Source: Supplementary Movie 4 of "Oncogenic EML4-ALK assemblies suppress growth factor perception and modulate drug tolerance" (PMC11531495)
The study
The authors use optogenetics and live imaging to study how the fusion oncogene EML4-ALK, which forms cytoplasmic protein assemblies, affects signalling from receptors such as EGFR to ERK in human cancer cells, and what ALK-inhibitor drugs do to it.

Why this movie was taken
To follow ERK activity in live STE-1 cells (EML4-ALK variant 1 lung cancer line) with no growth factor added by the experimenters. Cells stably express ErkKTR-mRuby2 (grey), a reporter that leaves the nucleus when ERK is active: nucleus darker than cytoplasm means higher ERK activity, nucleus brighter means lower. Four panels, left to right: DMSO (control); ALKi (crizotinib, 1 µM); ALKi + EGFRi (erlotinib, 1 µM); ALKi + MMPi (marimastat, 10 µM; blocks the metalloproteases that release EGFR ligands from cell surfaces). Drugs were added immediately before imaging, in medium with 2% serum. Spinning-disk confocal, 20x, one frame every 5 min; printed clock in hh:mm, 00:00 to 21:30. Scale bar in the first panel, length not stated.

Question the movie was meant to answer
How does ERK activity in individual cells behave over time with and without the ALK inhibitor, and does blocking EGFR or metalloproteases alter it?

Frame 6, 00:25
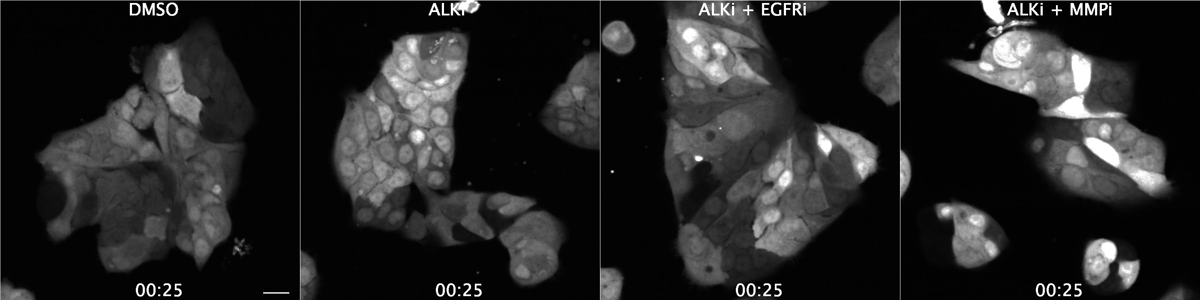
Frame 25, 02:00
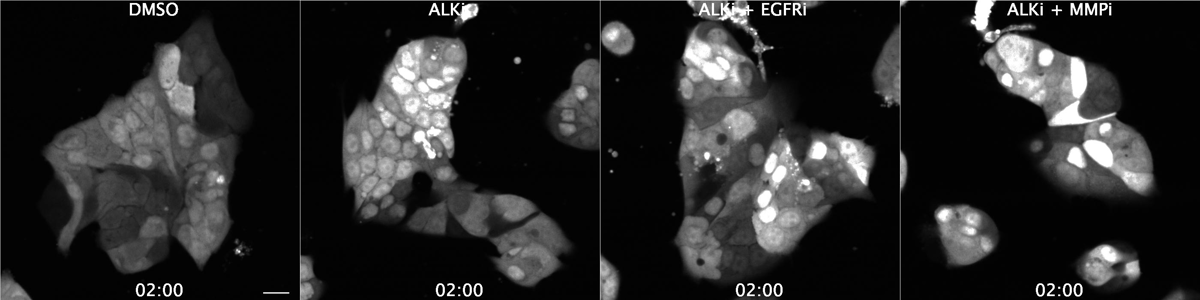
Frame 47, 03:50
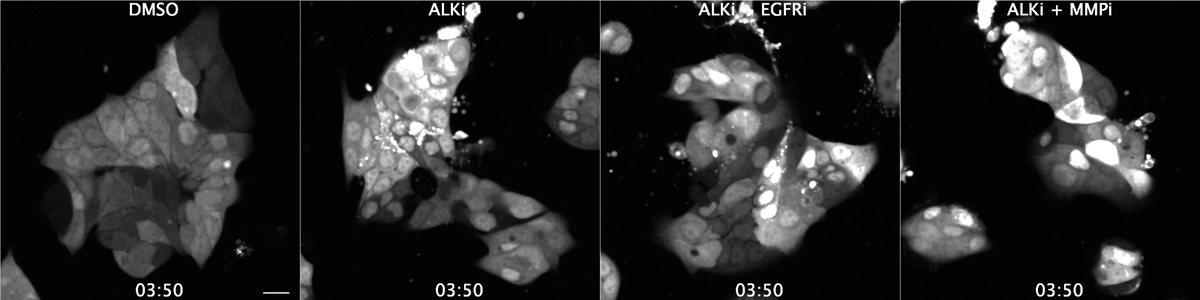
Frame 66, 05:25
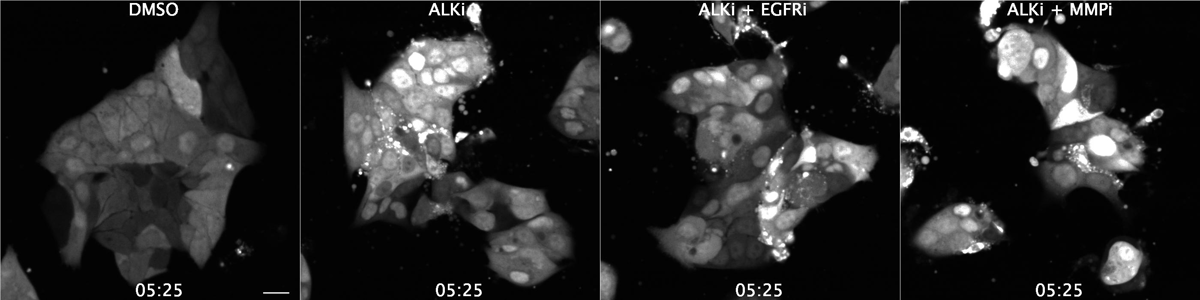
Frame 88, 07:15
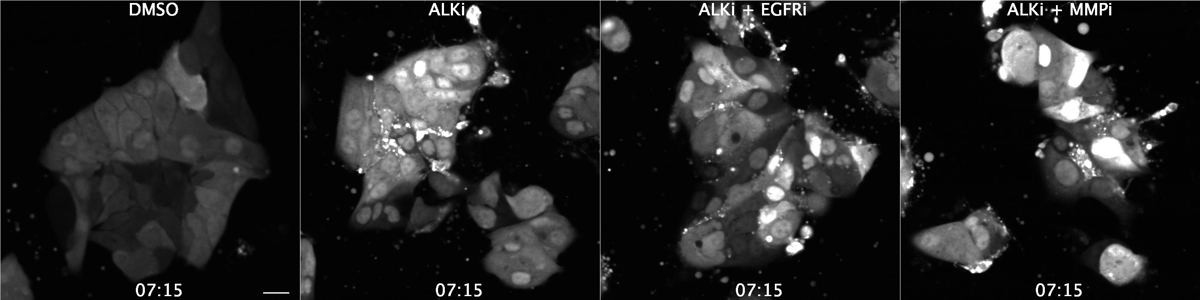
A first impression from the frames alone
Clear neighbour pulse at 04:40 despite metalloprotease inhibition. Seen: a cell collapses at 04:35-04:45 and the adjacent large nucleus, measured in the notes, drops from 1.66 to 0.82 and returns to 1.4 by 04:50. Inference: shedding may not be the only route. Membrane-bound ligand acting by contact, intracellular ligand released by rupture, mechanical stretch, or incomplete drug action could all do this.

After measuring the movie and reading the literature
Dying cell's neighbour pulses ERK despite metalloprotease block
With a drug present that should stop cells clipping growth factors off their surface, one lung cancer cell beside a dying cell still showed a 5-10 minute switch-on of its ERK reporter, a reduced but remaining response that the paper itself reports.

What cannot be settled comes first: this movie has no test that separates incomplete drug action from contact ligand, rupture or stretch, and the clear event is one nucleus in one frame.

That event is real. In the lower half of the main ALKi + MMPi island a cell loses nuclear contrast at frame 56, collapses at 57 and is granular by 59. The large nucleus beneath it stays round, outlined and uncovered. Its nuclear/cytoplasmic ratio is 1.64-1.73 before, 1.51 at frame 56, 0.95 at frame 57 (04:40), 1.44 at frame 58 and 1.63 at frame 59. Nuclear signal falls while cytoplasmic signal on the side away from the death rises, and their sum stays within its earlier range. There is no drift, repeated frame or brightness jump. The cell does not divide in the following five hours, so pre-mitotic reporter export is excluded.

The counts limit the claim. Of four nuclei near this death, one inverts clearly, one loses contrast a frame later beside another fragmenting cell, and two stay unchanged. Two deaths in the lower-left island, at frames 47 and 56, show no responding neighbour. Three further inversions occur in the panel, one with debris nearby and two without a resolved death. Death next door is therefore neither sufficient nor clearly necessary here; the link to death rests on timing plus the paper's statistics. Without marimastat, groups of neighbours respond in the ALKi panel and in Movie S5.

The first reader's inference, that shedding may not be the only route, is reasonable but untested. Incomplete suppression is the simplest account, since the drug was added only at time 0. Membrane-tethered ligand is also compatible. Mechanical pull is less likely because the EGFR inhibitor removes most neighbour pulsing in the paper's data.

The source paper already contains this. It states that marimastat reduced pulses less than erlotinib, 'potentially due to MMP-independent juxtacrine signals'. Fig. 6I marks such a neighbour, and Fig. 6L shows about 10.5% of neighbours against about 2.5-3% of non-neighbours pulsing, p = 0.0008. Fig. 7E counts pulses under the same combination. Only the sentence saying MMPi 'prevented' pulsing overstates the case. Outside the source, residual ERK waves after removal of four EGFR ligands are published for MDCK cells (PMC8548211).

So the observation is sound, but it is one example of a result the authors report, quantify and explain in the same way. Nothing new remains beyond the single event.

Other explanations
1. Focus, overlap or distortion: about 6%. For: cell contracts at f56-58 and summed signal drifts upward after f58. Against: intact outline, cytoplasm rises while nucleus falls, no drift.
2. Mechanical stretch or squeezing acting on ERK or nuclear transport: about 10%. For: target and neighbour change shape together. Against: other nearby nuclei do not invert; EGFRi removes most neighbour pulsing at population level. Not directly tested.
3. Pre-mitotic export (excluded in Methods): under 1%. Target not seen to divide by f122, over 5 h later.
4. Coincident spontaneous pulse: about 6%. For: two lower-right inversions have no resolved death beside them, and two deaths have no responder. Against: exact frame match; random rate about 2.5-3% per death window.
5. Ligand released from inside the ruptured cell: compatible, untested; counted within 'other' routes.

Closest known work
Nearest, opened: PMC11531495 (source). Same cells, drugs, event type and the juxtacrine suggestion. What is left: only the description of this single event and its silent neighbours.
PMC8548211 (passages opened; abstract): MDCK ERK waves suppressed 'albeit incompletely' when four EGFR ligands are removed; ADAM17 loss lowers mean ERK. Differs: migration waves, no deaths.
PMC9499537 (passages opened): apoptosis-induced ERK waves in human colon monolayers, not stopped by caspase inhibition, shedding by MMPs presumed. No MMP-inhibitor residual seen in the passages read.
PMC11308913 (abstract only): apoptosis-induced ERK waves in MCF10A.
PMC12603049 (abstract only): RTK/ERK information rate in STE-1 rises after oncogene inhibition.

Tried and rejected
Automated search for transiently dark nuclei: it found the known event but with a low score (0.06), and most higher hits were debris gaps, panel text or cell edges, so its per-panel counts (3, 21, 28, 16) are not used and no condition comparison is claimed from pixels. It pointed to the two lower-right inversions, then measured. A first parallel run crashed. A whole-ring ratio for the target was rejected because the ring includes the bright dying cell. Looking for responders to the lower-left deaths at f47 and f56 found none. Citation-number lookup returned nothing; a further search found nothing closer.

